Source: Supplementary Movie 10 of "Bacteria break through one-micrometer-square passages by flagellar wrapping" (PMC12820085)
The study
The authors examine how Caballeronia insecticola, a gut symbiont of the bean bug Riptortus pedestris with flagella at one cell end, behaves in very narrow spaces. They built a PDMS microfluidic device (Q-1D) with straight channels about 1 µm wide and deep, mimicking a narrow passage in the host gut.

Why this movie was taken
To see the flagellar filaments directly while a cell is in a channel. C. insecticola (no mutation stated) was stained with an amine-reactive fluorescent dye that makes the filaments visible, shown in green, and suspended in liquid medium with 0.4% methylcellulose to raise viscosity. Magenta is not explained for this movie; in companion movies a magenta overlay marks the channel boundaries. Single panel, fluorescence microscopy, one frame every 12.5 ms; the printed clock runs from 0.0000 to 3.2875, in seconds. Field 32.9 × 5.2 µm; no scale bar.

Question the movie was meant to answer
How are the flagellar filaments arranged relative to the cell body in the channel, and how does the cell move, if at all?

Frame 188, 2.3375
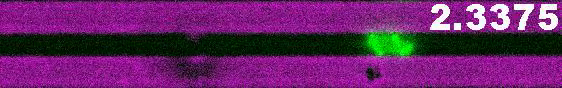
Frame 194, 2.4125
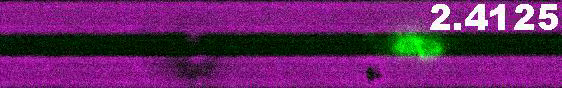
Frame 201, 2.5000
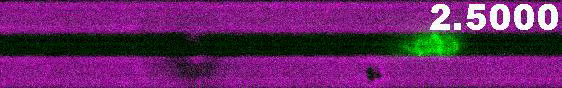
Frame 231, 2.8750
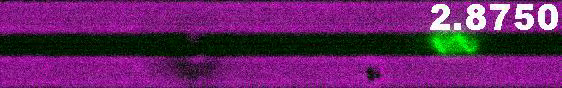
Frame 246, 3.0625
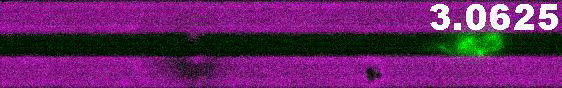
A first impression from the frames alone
The wrap nearly stops and restarts without unwrapping or changing direction. Seen: the bands turn only a few times per second from 2.5250 s and look nearly unchanged between about 2.575 and 2.6875 s. The cell then holds its place, and the same forward motion resumes with turns again passing rearward. The strand behind the body stays joined to it. Established: in Pseudomonas putida, motors of a polar tuft can pause, and long pauses let the bundle come apart. Inference: tight walls, or the brevity of the pause, may keep the wrap folded when torque is lost, so a cell in a gut passage could resume without having to rewrap. A snag on the wall that stalled running motors would look the same.

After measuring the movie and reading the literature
Wrapped flagella stall briefly, then resume
In one recorded bacterium, flagella wrapped around the body nearly stopped turning for about a tenth of a second in a one-micrometre channel, probably slipped slightly backward, and then drove the cell forward again without unwrapping.

This is one event in one cell, and its cause was not tested: no motor was measured, the body was not tracked apart from the filaments, and no second labelled cell with such a pause was available.

The cell moves along the channel with its flagellated end in front. Bright bands, the turns of the wrap, pass rearward while it advances at about 7.7 µm/s. From about frame 197 the bands slow, and between frames 207 and 215 they are nearly still. The front moves at only 0.2 µm/s over frames 211-221. Frames are not repeated. The wrap does not open, and forward motion returns. That part of the first reader's observation holds.

One part needs narrowing. Just before the restart, over frames 215-219, the bands appear to move forward along the body by about 3 px in both halves, the only such stretch in the movie. The front edge dips back by about 0.19 µm and the trailing strand's tip moves forward by about 1.2 µm over frames 208-220. Against this, a second measure of band phase was mixed in sign, wrap and strand are out of step over frames 211-215, and the front edge could be filament light. A small back-step is likely, not proven. Missing frames are also likely shortly before the event, where the front jumps 19 px under an unbroken clock.

A motor pause, with brief reversal or elastic recoil, is the best reading at about 0.5. A wall snag stalling the motors, at about 0.35, is not excluded.

Do tight walls hold the wrap closed? Nothing here shows that they are needed. In open methylcellulose (Movie S9), 1 of 2 wrapped cells stayed folded and nearly still for about 250 ms, though it is clipped, may touch glass, and later changed shape. In Movie S12 a cell in a device channel did unwrap. Movie S13 reuses this recording, so no independent repeat exists.

In what I read, the paper does not report the pause, and Fig. 3i ends before it. Short motor stops in every swimming mode, wrapped included, are known in P. putida. What is left as new is one instance in a one-micrometre channel with the wrap kept. An aborted reversal is the most interesting reading, at 0.25.

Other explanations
(1) Snag or wall friction stalling running motors, about 0.35 (with or without recoil). For: one event at one place; the same cell slows elsewhere; nothing here measures torque. Against: gradual slowing; a snag letting go should send the cell forward, yet the first movement appears to be backward. The clock hides the upper wall there.

(2) Thermal or passive movement of an unpowered wrap making the apparent back-step, about 0.1. Against: coherent in both halves over 4 frames.

(3) Out-of-plane sweep of the strand, or redistribution of filament light at the front, mimicking part of the back-step, about 0.3 for those two measures. Against: wrap bands shift forward at about the same time.

(4) Repeated frames, aliasing or splice as the cause of the pause, under 0.05: noise changes each frame and motion is far below half a band spacing. The jump at frame 194 is earlier.

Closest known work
Nearest: PMC5711944 (opened in passages), P. putida. Same: stops of motor rotation interrupt all three modes, wrapped included, some "very short, barely affecting the course of locomotion"; longer stops let the bundle disassemble. Differs: open liquid, other species. Left as new: one such stop with the wrap kept in a 1 µm channel, in C. insecticola, with a probable small back-step.

PMC9021275 (opened in passages), model: pauses between modes; a sudden reversal without pause interrupts unwrapping; during a pause the flagellum relaxes to the cell axis. Here the wrap stayed folded for about 0.1 s.

PMC9765564 (opened in passages), P. putida stators: runs interrupted by stops and reversals; nothing found on pauses of the wrap.

PMC12820085 (source, opened): same cell, pause not found.

The earlier paper on wrapping in this symbiont was not found by search and is unread.

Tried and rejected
Phase demodulation at 28 px: no clean pitch peak, isolated single-frame jumps, mixed sign over 214-219, so turn counts are not used. Lag-1 matches of +13 to +16 px at scattered frames were taken as aliases at the search limit and excluded by limiting the range to 10 px. Movie S12 as decoded skips frames and its channel looks wide; pauses not scored. The dcheA cell in S13 creeps to a halt with its unwrapped filament still flickering, which shows that a cell can stop while filaments move, a point for stall-type rivals, though here the bands stopped too. S3 kymographs show cells that halt and move on, but wrap state is invisible.

